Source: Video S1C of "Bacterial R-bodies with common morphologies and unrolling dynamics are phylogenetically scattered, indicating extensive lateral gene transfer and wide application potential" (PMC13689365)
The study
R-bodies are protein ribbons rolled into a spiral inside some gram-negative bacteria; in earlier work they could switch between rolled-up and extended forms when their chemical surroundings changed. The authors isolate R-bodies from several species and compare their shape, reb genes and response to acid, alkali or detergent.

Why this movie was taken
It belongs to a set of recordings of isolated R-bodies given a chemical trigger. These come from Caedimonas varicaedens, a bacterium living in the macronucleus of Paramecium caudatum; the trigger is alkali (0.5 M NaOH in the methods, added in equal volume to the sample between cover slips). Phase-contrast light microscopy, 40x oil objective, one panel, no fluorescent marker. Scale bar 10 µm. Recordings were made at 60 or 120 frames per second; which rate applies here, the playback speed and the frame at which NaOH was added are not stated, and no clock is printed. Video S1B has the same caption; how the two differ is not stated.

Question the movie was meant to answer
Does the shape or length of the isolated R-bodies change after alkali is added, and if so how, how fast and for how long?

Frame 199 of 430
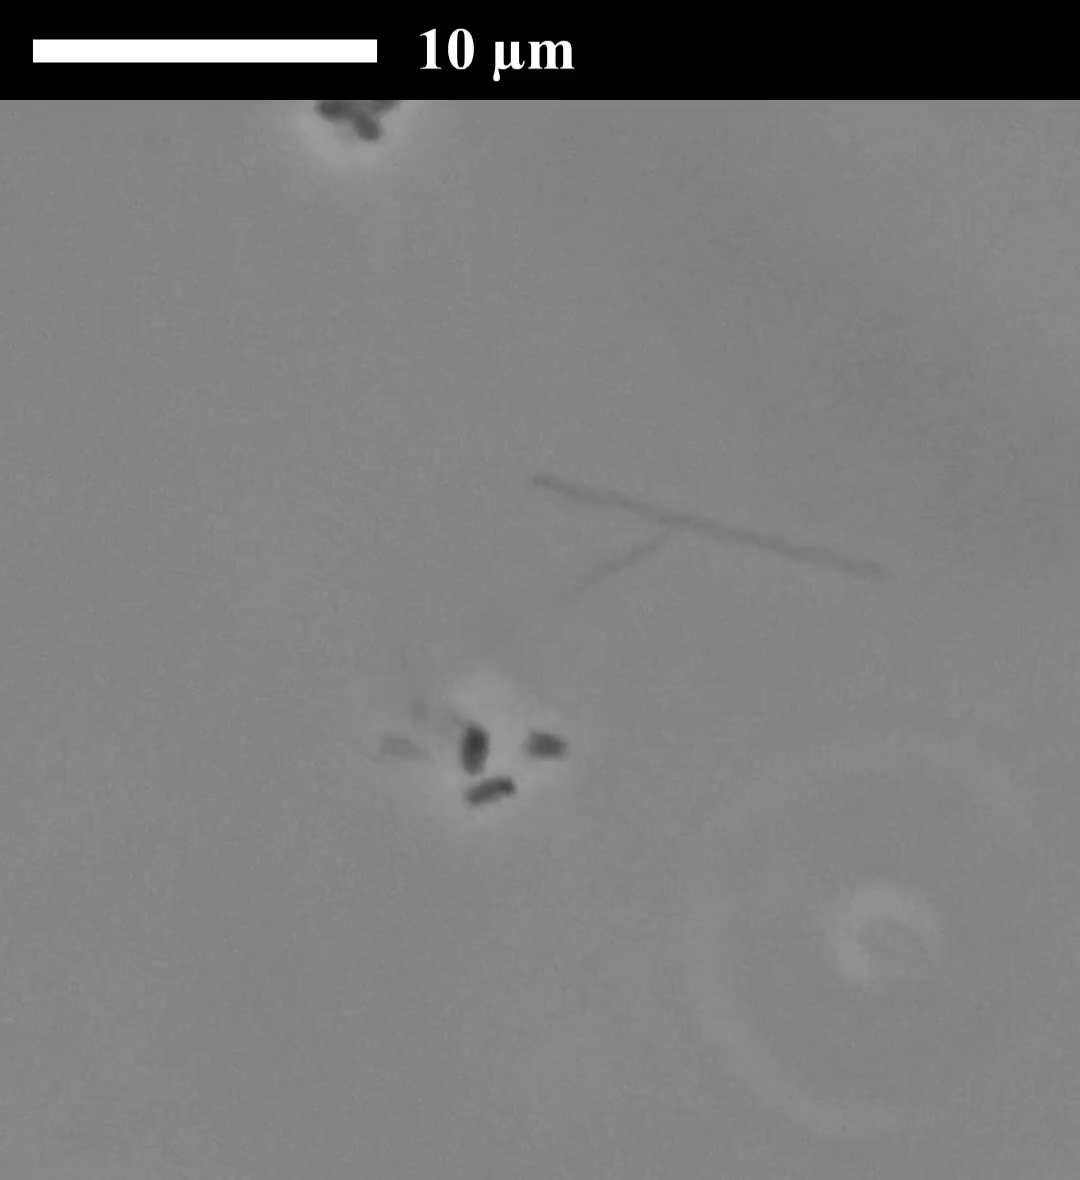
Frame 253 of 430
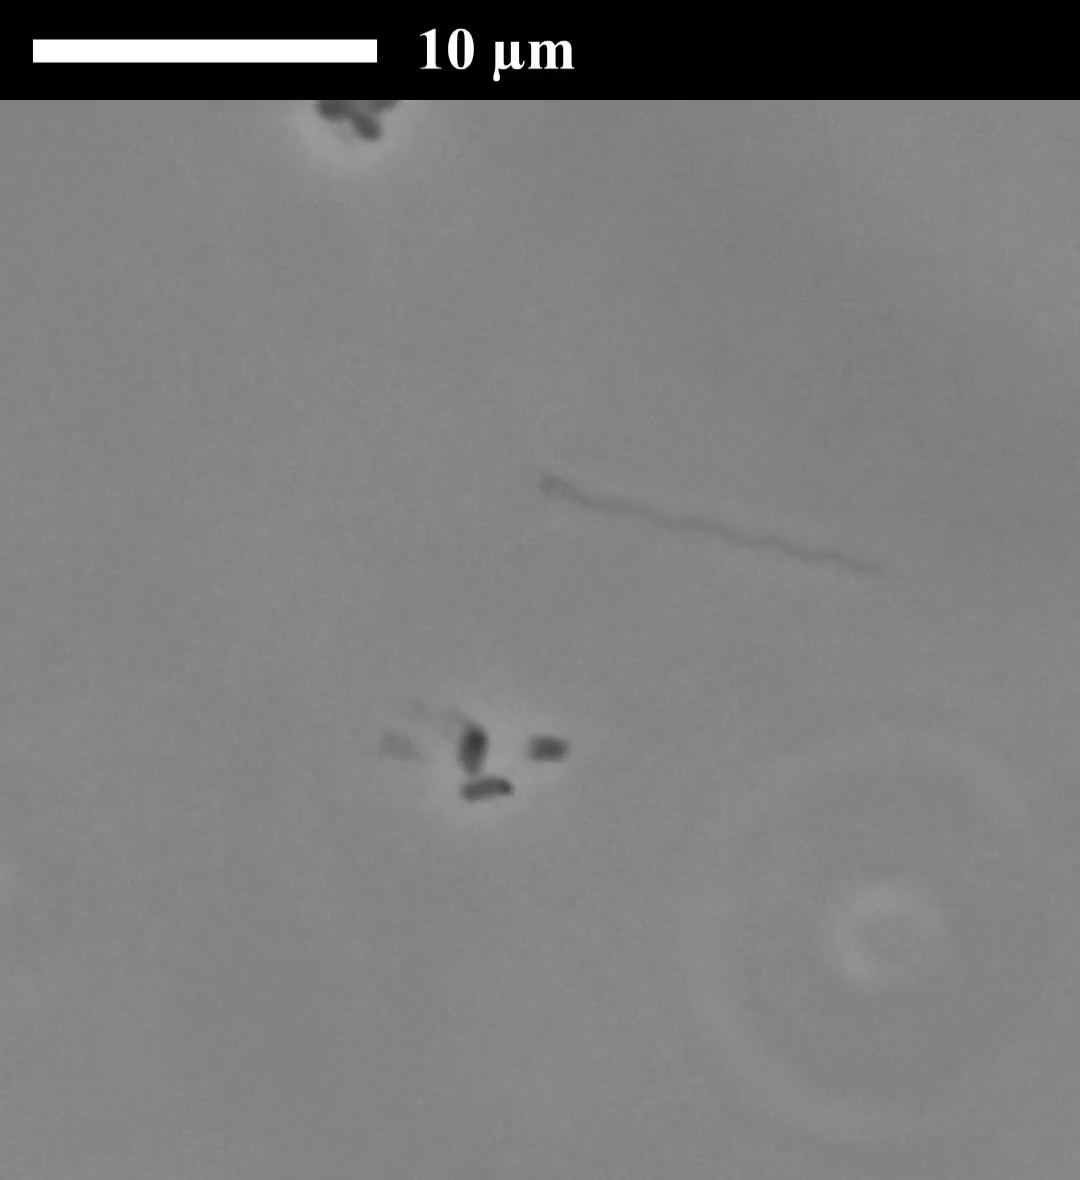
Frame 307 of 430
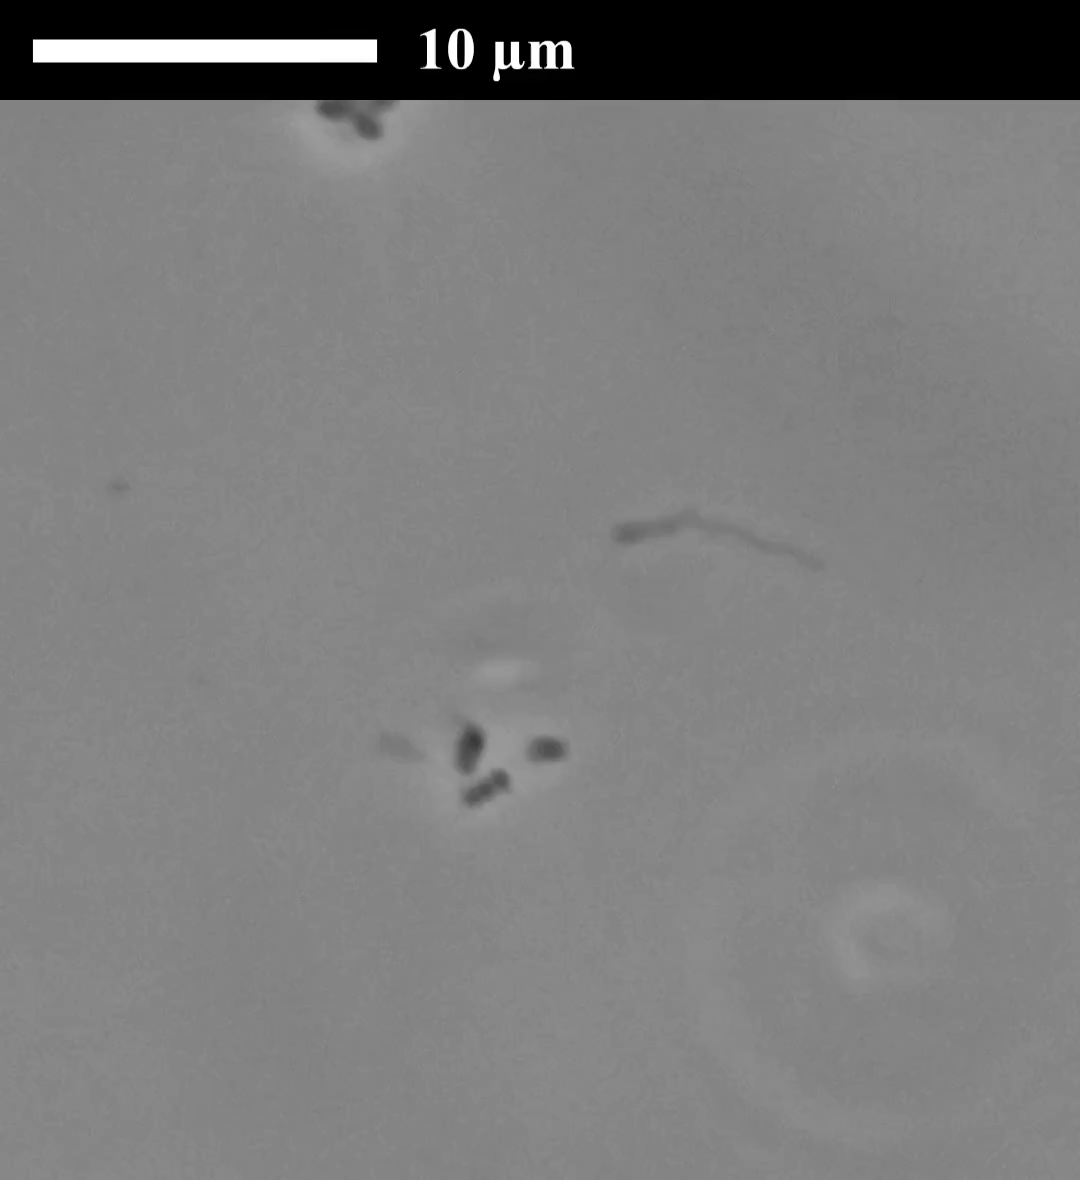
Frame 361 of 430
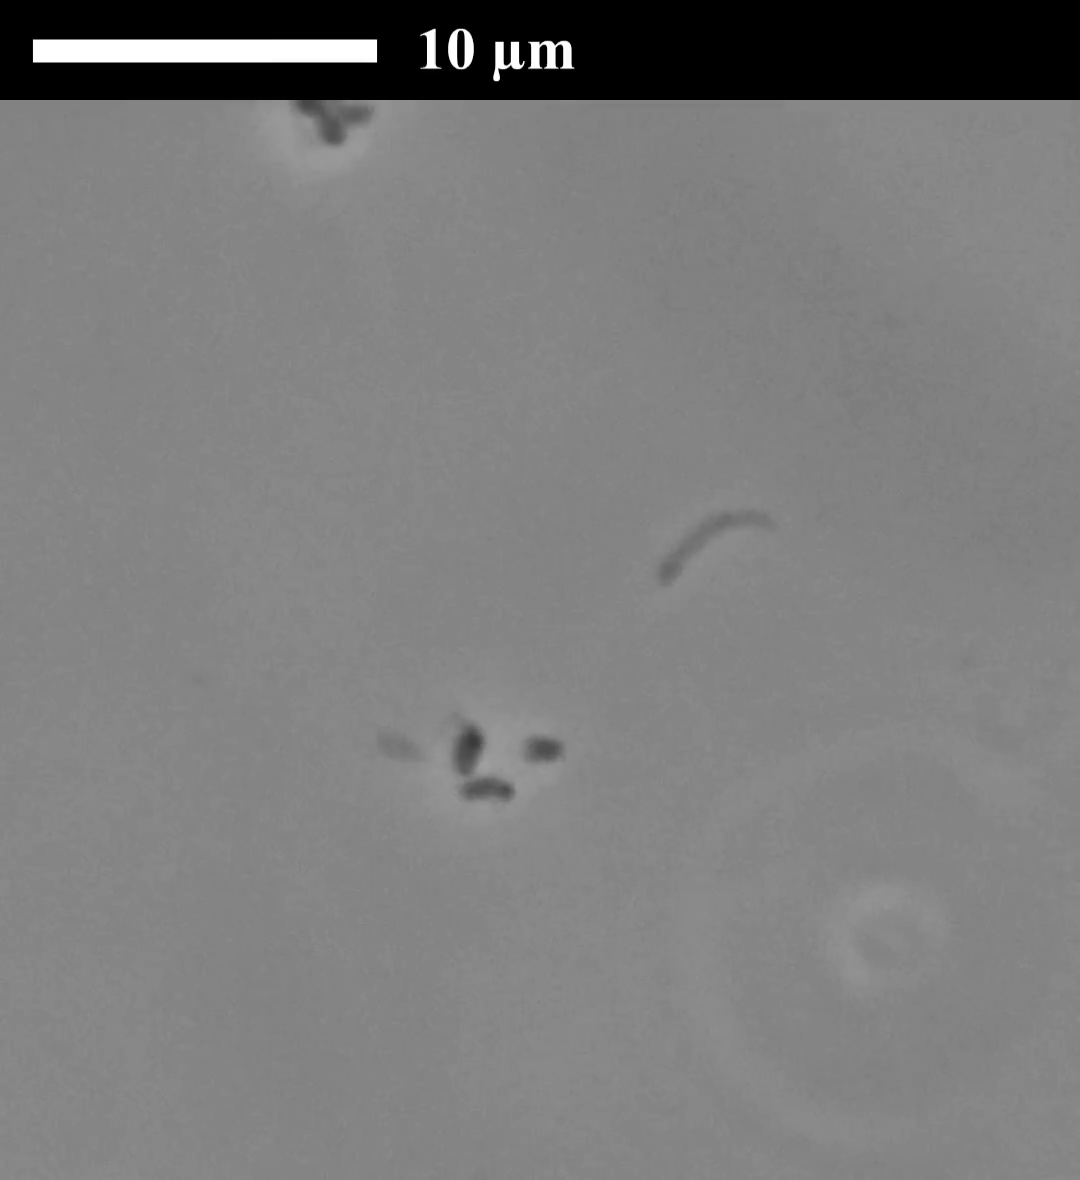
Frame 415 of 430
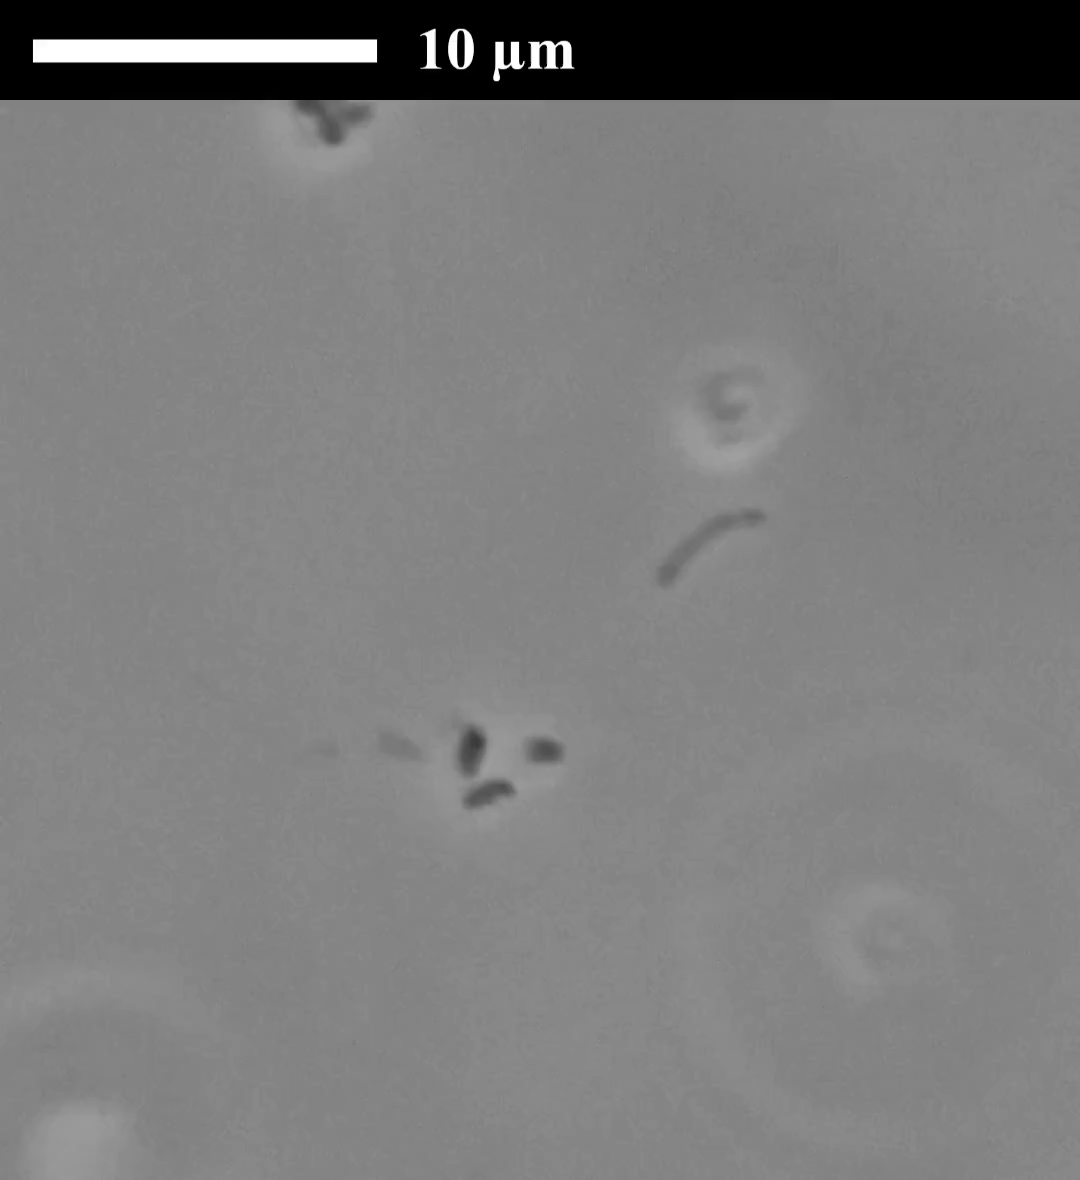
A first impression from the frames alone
Extended R-body converts into a thicker, shorter third form behind a moving front. Seen: the roughly 10.8 µm thin ribbon shortens to a rod of about 3.7 µm as a dense, wider segment grows from one end. The thin arm keeps its earlier look up to a fairly sharp boundary. Established: other R-bodies are described as switching between rolled and extended forms. Inference: this is a third packing state that spreads cooperatively, for example the telescoped helix collapsing to a wider tube of lower pitch. Alternatively, alkaline denaturation advances from a weak end. A sharp, travelling boundary with about 3 µm of thin ribbon giving 1 µm of thick suggests a defined geometry rather than formless collapse, but only one R-body was followed.

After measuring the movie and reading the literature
Extended R-body shortens behind a one-way moving front
In alkali, one unrolled bacterial protein ribbon stayed long for almost three seconds, then shrank to about a third of its length as a dense section grew from one end while the rest stayed thin, and it stopped as a short curved rod without rolling up again.

This rests on one R-body (1 of 1 that could be followed); replication and the structure of the shortened form could not be tested.

After alkali it shoots out to 11.6 µm within a few frames, leaving a dark rolled remnant at its left end in frames 67-72 that has gone by 73. It stays extended until about frame 235, about 2.7 s at the 60 frames per second given in the supplement. Over the next 2.2 s it shrinks to 4.14 ± 0.04 µm and stays there.

The shortening is not uniform. A dense knob forms at the left end, comes free at about frame 270 and lengthens. Measured at fixed distances from that end, each half-micrometre switches in turn from 9-11 to about 19-22 grey levels and then holds; the far tip is unchanged until last. Late in the contraction the boundary is about 0.6 µm wide, near the optical blur. Dense form grows at 2.3-2.8 µm/s and thin form disappears at 5.0-5.4 µm/s. The observation is real.

Several results limit the reader's reading. 'Thicker' is mostly 'darker' (apparent width 0.375 to 0.436 µm). Conversion is about 2:1 in the steady part, not 3:1. The first half-micrometre stays denser than the rest. Part of the drop at frames 268-276 is the freed end leaving the image plane. Nineteen percent of the integrated darkness is lost.

The paper explains part of it: alkali-extended R-bodies of this species retract by themselves and in many cases do not fully return to the rolled state, and retraction kinetics were not determined. No passage I read describes a front. Figure images could not be opened.

My preferred reading is incomplete retraction starting from the end that uncoiled last. From Table 1, turns closing from 1.04 to 0.43 µm would shorten the ribbon about 2.4-fold, which is compatible. But the visible undulation has a 2.05 µm period, so the turns cannot be counted. A true third packing state, or denaturation advancing from one end, remains possible.

The other ribbons drift away thin, and the other alkali movie stops about 0.5 s after extension. Acid-extended Ro. alexandrii stays long for 2 s, but species and trigger differ. Longer alkali recordings of several surface-held R-bodies, with electron microscopy of halted rods, would decide: constant final ratio and touching turns favour a tube; variable lengths or amorphous material refute it.

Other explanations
1. A distinct third packing state (close-packed tube or altered lattice) spreading cooperatively: about 30%. For: two darkness plateaus, narrow boundary, stable final length. Against: n = 1; the first end is denser; conversion ratio not constant; pitch unresolved.
2. Alkaline denaturation or collapse advancing from a weak end: about 25%. For: 0.5 M NaOH; the transition cannot be induced again; curved, static product; 19% of darkness lost. Against: unchanged thin arm, a single fixed plateau behind the front. Light microscopy cannot exclude it.
3. Folding or zipping back of the ribbon: about 5%. The angle between the arms opens instead of closing while the dense arm grows (frames 278-311).
4. Focus or projection: under 5% for the whole effect. It explains the jump at 268-276 and dips at 314-323, not the steady fall or the in-focus rod.
5. A local alkali gradient or flow setting the front's direction: about 10%. Objects drift past, so it is not excluded.
Rivals 1 and 5 overlap with the best explanation, so figures do not add to one.

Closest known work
Nearest: PMC13689365 (source, opened). Same movie; reports transient alkali extension, spontaneous retraction and incomplete return. Left as new: how retraction proceeds in this one R-body (one-end start, moving boundary, speed, final length).
PMC8322103 (opened by keyword): Ps. aeruginosa R-bodies from coiled (~450 nm) to extended (~5.5 µm), with a still SEM image of one partially extended; no dynamics or alkali in the passages found.
PMC13430693 (opened by keyword): Reb sequences and acid-induced unrolling; no retraction mechanics in the passages found.
PMC4337605 (opened by keyword): cofilin-driven, one-directional spread of a thicker, shorter-pitch state along actin filaments. Same general kind; differs in protein, cause and scale.
Seen by abstract only: PMC3605589 (helical forms of flagella), PMC8432965 (travelling kinks in Spiroplasma).
Polka & Silver 2016 and Pond et al. 1989 are the likeliest places for earlier descriptions; four searches did not return them and I did not read them, so absence from print is not established.

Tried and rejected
Repeated or spliced frames: none. One fixed 3:1 conversion ratio: rejected, about 2:1 in the steady part. Gradual darkening of the whole ribbon: rejected. Fully uniform dense form: rejected, the starting 0.5 µm is denser. Fold-back: rejected from the arm angles. Helical pitch: only a 2.05 µm undulation in the thin arm; none measured in the dense rod, whose width is near the optical limit. Automatic lengths in S1A and S1B were too noisy to use; those movies were judged by eye. Unconstrained boundary fits were unstable; bounded fits are usable only from about frame 325. Other ribbons in this movie: none stays in view long enough.

